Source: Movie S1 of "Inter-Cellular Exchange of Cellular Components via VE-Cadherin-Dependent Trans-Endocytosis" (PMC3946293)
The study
The authors express fluorescently tagged VE-cadherin (VEC), the main adhesion protein of endothelial junctions, in cultured cells. They mix differently labelled cell populations and use live spinning disk confocal microscopy to study how VEC behaves where neighbouring cells touch.

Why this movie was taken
It pairs two cell types. COS7 cells (monkey kidney fibroblast line), which do not normally make VEC, express VEC fused at its cytosolic C-terminus to EGFP. HUVECs (human umbilical vein endothelial cells) have their own untagged VEC and carry the far-red protein TagRFP657. The movie caption calls this VEC-TagRFP657, but elsewhere the paper says TagRFP657 alone, so it is unsure whether it is fused to VEC. Three panels, unlabelled; by their colours, left is green (VEC-EGFP, COS7), middle is red (TagRFP657, HUVEC), right is the merge. 60x objective, one focal plane, about 13 s per frame, 116 frames, about 25 min; clock printed in each panel. No scale bar in the frames.

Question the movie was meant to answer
How does the VEC-EGFP signal behave over time at and around the contact between a COS7 cell and a HUVEC?

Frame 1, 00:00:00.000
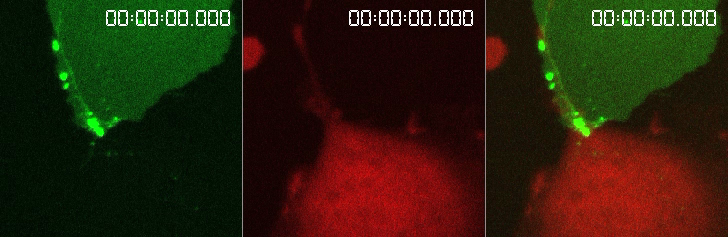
VE-cadherin (VEC) spans the plasma membrane and holds endothelial cells together: its extracellular domains bind VEC on the neighbouring cell, while its cytosolic tail links through catenins to actin. Bound VEC gathers into clusters that are normally remodelled and endocytosed. Here the COS7 cell supplies VEC-EGFP and the HUVEC supplies untagged VEC, so any EGFP originates in the COS7 cell. Because EGFP sits on the cytosolic tail, EGFP inside the HUVEC would suggest that the tail, and perhaps whole VEC, had crossed with it, rather than a shed ectodomain.

The two cells have already made contact. VEC-EGFP is concentrated in intense clusters where the COS7 tip meets the HUVEC, and in further clusters along the COS7 flank, beside a thin TagRFP657-positive process that probably belongs to the HUVEC. The free COS7 edge has only diffuse VEC-EGFP, which fits trapping of VEC by binding to a partner. TagRFP657 fills the HUVEC body without marking the junction, so it reports cell territory rather than HUVEC VEC.

A few faint EGFP puncta already lie over the HUVEC, just beyond the contact and deeper. They could be transferred VEC, but thin COS7 protrusions or autofluorescent vesicles remain possible; their movement should help to distinguish these.

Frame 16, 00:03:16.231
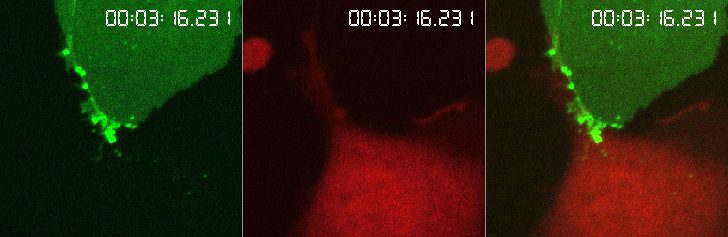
The two cells stay attached as the contact is pulled and remodelled. The COS7 free edge and the detached round cell nearby slide together by a similar small amount, so part of the contact's shift is movement of the whole field. Beyond that, the middle of the COS7 flank draws inward, the tip creeps a little farther over the HUVEC, and the HUVEC pulls in its outer margin. Both cells are therefore changing shape around an adhesive contact, which may put it under tension, probably through actin linked to VEC, though catenins and actin are unlabelled.

VEC-EGFP stays trapped along this contact, but the large rounded flank clusters give way gradually to smaller, more numerous ones joined by a ragged fringe. Existing clusters have probably been stretched or split, with some VEC redistributed. Meanwhile the HUVEC throws out ruffle-like folds at its free margins that change shape within tens of seconds, and these gather no obvious VEC-EGFP.

EGFP puncta persist over the HUVEC, and brighter ones now lie just beyond the tip. Deeper puncta change position, which favours mobile vesicles over fixed debris. No punctum is clearly seen detaching from the junction, so transfer remains unproven.

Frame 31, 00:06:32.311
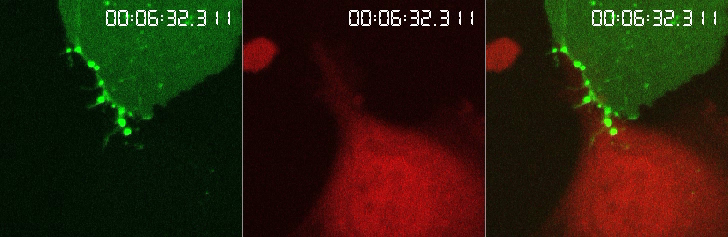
The COS7 margin keeps retreating while its VEC-EGFP-bearing membrane stays stuck to the HUVEC, so the contact is drawn into beads and strands. One flank cluster lags outside the margin, beside a faint flap of membrane. Between about 5:27 and 6:06 the flap collapses, and the cluster moves back to the margin with a thin strand trailing into HUVEC territory. Similar strands appear along the flank, and the fused tip cluster resolves into two beads. Points of strong VEC binding probably resist while weakly held membrane gives way, leaving retraction fibres; active COS7 filopodia or pulling by the HUVEC, whose process and margin shift the same way, remain possible.

The strand over the HUVEC from the tip persists. The puncta just beyond the tip move roughly with it, so they may be tethered to the contact or carried by the shifting HUVEC, rather than free endosomes. Such strands could supply VEC for transfer, but no bead or strand has visibly separated and entered the HUVEC.

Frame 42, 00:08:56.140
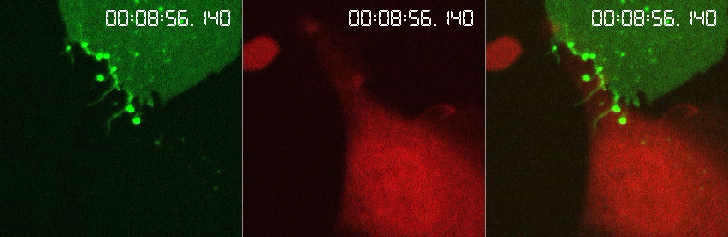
The COS7 margin keeps withdrawing, and some VEC clusters no longer follow it. The flank bead, still at the margin near 7:50, stands isolated over the HUVEC process by 8:30, while the strand once beside it remains rooted in the COS7 edge. The outer tip bead becomes rounder and more separate from its neighbour. Such beads are probably dense VEC–VEC adhesions that the HUVEC holds while weaker membrane retracts. Thin or out-of-focus tethers could still link them to COS7, and neither bead is shown inside the HUVEC.

Inside COS7, VEC-EGFP puncta become much more frequent behind the flank, while the diffuse signal keeps its level. The donor may be endocytosing some junctional VEC itself, though a change of focal plane could also bring vesicles into view.

The tip strand becomes longer and brighter, consistent with a stretched, VEC-rich retraction fibre. The HUVEC's nearby outer margin shifts the same way, so both cells probably contribute force.

The faint EGFP puncta now lie farther from the tip bead and spread apart, weakening my earlier idea that they are tethered to the contact. HUVEC movement explains part of this, but their differing paths favour vesicles moving in the HUVEC. Their origin remains unseen.

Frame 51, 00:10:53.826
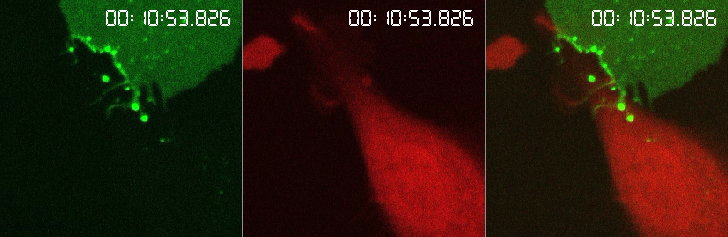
The HUVEC is now contracting away from its outer side while staying anchored at the COS7 contact, so its body becomes a taper pointing at the VEC-EGFP-rich tip. Its outer margin sweeps inward, fastest after about 10:00, and the ruffle beside the COS7 free edge collapses early. Actomyosin contraction with loss of substrate adhesion is the probable cause. The process also sends out a thin new fold, clear by 10:53, beneath the VEC strands, so contraction and protrusion coexist.

The tip strand swings toward the flank and the flank strand lengthens, as expected if their far ends are held by the moving HUVEC. The outer tip bead separates from its neighbour near 9:35, then lies closer again by 10:14. This elastic-looking excursion favours a hidden tether over completed release. The isolated flank bead also persists, shifting with the contact.

COS7's tip forms deeper slits and fingers. Faint EGFP puncta persist over the HUVEC, though fewer are in focus; none visibly came from a bead.

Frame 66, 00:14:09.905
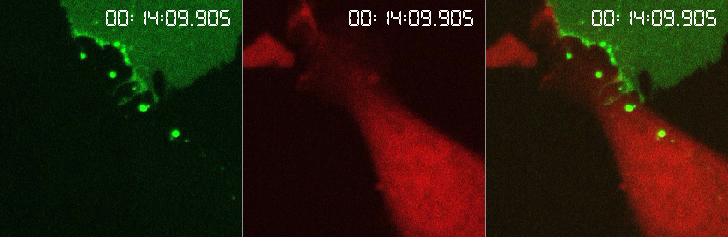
The HUVEC now appears to be carrying off a VEC-EGFP bead from the contact, so EGFP transfer looks more likely. The outer tip bead creeps away from its neighbour until about 13:04, then speeds up, most of its travel coming after 13:30. It now lies over the HUVEC body, with no visible link to COS7. The HUVEC margin hardly moves and the bead draws up beside a faint punctum once ahead of it, so it is not just riding a contracting cell.

This steady escape, without recoil, weakens my hidden-tether reading. The HUVEC has probably pulled free a piece of COS7 membrane through VEC–VEC binding, and retrograde actin flow or a microtubule motor may now move it. One focal plane cannot separate surface transport from internalisation.

The outermost flank bead also separates further from the COS7 edge: the faint membrane between them fades by about 13:30, and its trailing strand draws into it by 13:43. A faint thread pointing back toward COS7 by 14:09 means that a tether may remain. The remaining strands nearer the tip shorten and curl as if losing tension. The HUVEC process spreads a ruffle that curls into a ring by 13:30, then fades.

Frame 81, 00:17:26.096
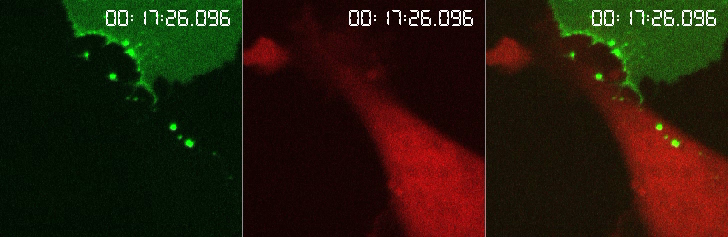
The HUVEC appears to be taking a second VEC-EGFP bead from the contact, so the first departure was not an isolated event. The inner tip bead creeps beyond the COS7 tip until about 15:41, then speeds up, and a dark gap opens behind it by 16:59. A narrow COS7 strand pointing toward it stays behind, as expected if VEC-rich membrane was stretched and then cut or torn, though an out-of-focus tether remains possible.

The bead follows much the same line as the first, which wavers, even stepping back around 15:41. The two touch at 17:13 but stand apart again by 17:26, so this first meeting does not hold. Faint puncta lie farther along roughly this line, suggesting a shared route. Such to-and-fro movement argues against one smooth inward flow, but a motor that changes direction and jerky local actin assembly would both fit; in a HUVEC co-culture from the same study, the authors report F-actin at an internalised VEC-EGFP vesicle. Internalisation is unproven here.

Along the flank, strands break down into small puncta, while the two isolated beads linger over the dimming process, whose ruffle collapses by 15:41. Detachment therefore does not by itself ensure transport; local HUVEC machinery probably matters.

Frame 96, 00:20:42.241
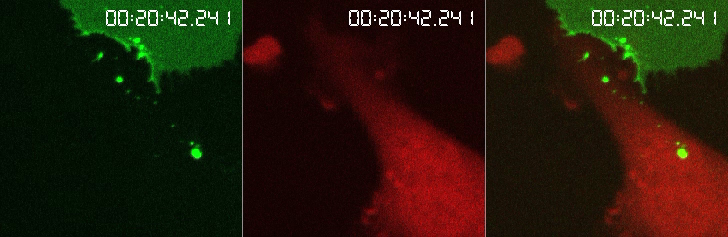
The two VEC-EGFP beads taken from the contact now join inside HUVEC territory, which makes internalisation more likely. The second bead jumps sideways by 17:52 and returns to line by 18:31; the first then steps back so that they touch at 18:57 and lie side by side, still distinct, at 19:10. From 19:36 they form one larger bead, drawn out at 19:49, which rounds up and moves deeper into the cell by 20:42. Such repeated meetings and reversals resemble motor-driven endosomes docking, perhaps fusing, though clustering below resolution or surface beads gathered by actin would look alike. Small puncta hover around the bead, possibly further vesicles arriving or budding.

The COS7 tip loses its branching VEC strands: they shorten to a single spike while faint puncta appear beyond it, one well along the beads' route by 20:42. Strand breakage is therefore probably releasing smaller VEC-rich fragments too.

The two isolated flank beads still only shift slightly, one drawn out into a tail. Meanwhile the HUVEC extends new ruffles along its far margin, without VEC-EGFP, so its membrane remains active.

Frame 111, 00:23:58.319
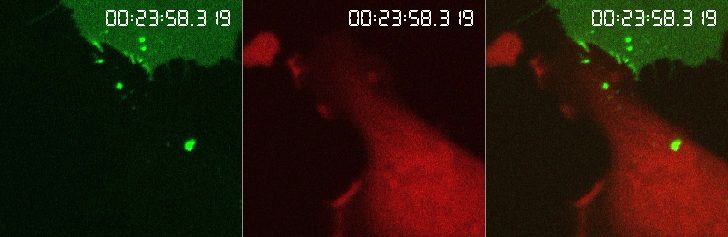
The HUVEC keeps the VEC-EGFP it took from the contact but stops drawing it deeper. The joined bead becomes two-lobed from about 21:08, is two touching beads at 21:34 and closes up again by 21:47, so docked vesicles or a cluster explain it better than complete fusion. It then backs toward COS7 in jerks until about 23:06 and settles. Faint TagRFP657 spots share only part of this movement, so cell movement probably accounts for some of it and a motor reversal or slackened actin flow for the rest. Its satellite puncta thin out, through merging or loss of focus.

The COS7 free edge, away from the contact, now withdraws too and hangs in arcs between thin, dim strands, probably retraction fibres. The donor is therefore retracting more widely, not only where the HUVEC holds it. Its tip spike shortens, and two clusters behind it round up within COS7 territory, so some VEC probably stays with the donor. The flank beads are still not carried off.

The HUVEC spreads a thin lamella beside its process, which folds back by 22:52, while a longer-lasting ruffle-edged sheet advances lower down. Neither gathers VEC-EGFP, so ruffling alone does not explain the uptake.

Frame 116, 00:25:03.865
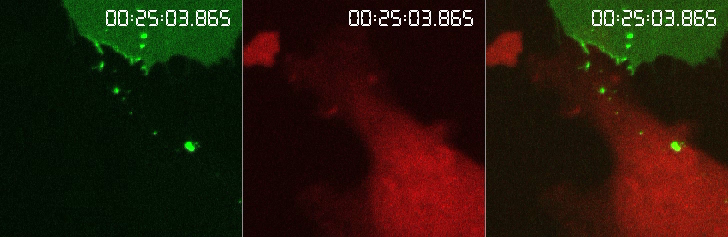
The HUVEC ends the movie still holding the joined VEC-EGFP bead, and smaller VEC-EGFP puncta now form a sparse trail between it and the flank contact. One punctum comes into view along this route by 24:50, then steps slightly away from the joined bead by 25:03. Reversing vesicle traffic would explain this, but its source is unseen and it may have entered the focal plane. Tiny satellites also reappear beside the joined bead, so their earlier thinning was probably partly loss of focus.

COS7's tip spike shortens and curls as its margin withdraws, while clusters remain inside the donor. The nearer flank bead shifts slightly farther from COS7, without the long run of the tip beads.

The HUVEC's lower ruffle crumples, then gives way to a diffuse lamella by 24:50; another ruffle rises on the margin near the bead, again without VEC-EGFP. Overall, the movie shows VEC-EGFP moving from the contact into HUVEC territory, probably by uptake of torn donor junction membrane; endosomal residence remains unproven.

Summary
VE-cadherin (VEC) on one cell binds VEC on its neighbour, and its tail couples to actin through catenins, so a contact both sticks and carries force. Here COS7 VEC-EGFP was already clustered where the cell met the HUVEC at 0:00, but stayed diffuse at the free edge, as expected if partner binding traps it. By 6:32 the COS7 margin was withdrawing and the contact had been drawn into beads and strands, probably because VEC-rich points held while weaker membrane gave way. Puncta also became frequent inside COS7 by about 9:00, so the donor may take back some VEC. The HUVEC body tapered toward the contact, fastest after about 10:00, so both cells probably pulled. One tip bead sped into HUVEC territory after 13:30, and a second left the contact between about 15:41 and 16:59. The two touched and parted at 17:13 and 18:57, joined from 19:36, moved deeper until about 20:42, and opened briefly into two beads at 21:34. The joined bead then backed up until about 23:06 and stayed. At 25:03 it remained over the HUVEC with a sparse trail of puncta, while other clusters stayed in COS7.

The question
VEC-EGFP concentrates at the contact, breaks into beads and strands as COS7 withdraws, and partly passes into HUVEC territory. The movie answers the question partly. Departure from the contact is clear: compare 6:32, with both beads at the tip, with 14:09, when one lies over the HUVEC body, and 20:42, when the two have joined deeper in. Since only COS7 makes VEC-EGFP, COS7 is the source. Uptake of torn donor junction membrane is the likeliest reading, but one focal plane cannot separate endosomes from beads on the HUVEC surface, or exclude out-of-focus tethers. Claudins offer a precedent: in epithelial cells, bound claudins and membrane from both cells enter one cell together in a double-membrane vesicle [PMC5557494]. Here the beads carry no extra TagRFP657, and HUVEC VEC is unlabelled, so whether it enters with COS7 VEC is unknown. EGFP marks the tail, so it does not prove that whole VEC crossed. No VEC-free control is shown, so dependence on VEC binding is untested here.

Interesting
1. Two flank beads parted from the COS7 edge but lingered over the thin HUVEC process, while the tip beads travelled far. Detachment and transport may be separate steps, the second needing local HUVEC machinery. Moderately sure of the difference, unsure of the cause. Test: label HUVEC actin and microtubules, then inhibit Arp2/3, myosin II or dynein in HUVECs alone, using washout before mixing or knockdown.

2. The tip beads followed similar routes, sometimes reversed, met and parted more than once, then joined and still opened into two at 21:34. This could be motor-driven endosomes docking, or surface clusters gathered by actin. Sure of the meetings; complete fusion before 21:34 is unlikely. Test: HUVEC Rab5 or Rab7 markers, fast z-stacks, and acid quenching of a pH-sensitive tag on the VEC ectodomain.

3. Beads left while the COS7 margin was withdrawing and the HUVEC had tapered, so tension may tear out junction membrane. Plausible, but only a correlation in one cell pair; late in the movie COS7's free edge withdraws too, so its retraction need not be driven by the HUVEC. For HUVEC pairs the authors report that blebbistatin inhibits the transfer, but a drug added to the culture does not show whose myosin matters. Test: traction force microscopy, myosin inhibition in each cell separately, and a donor membrane dye to see whether lipid crosses too.

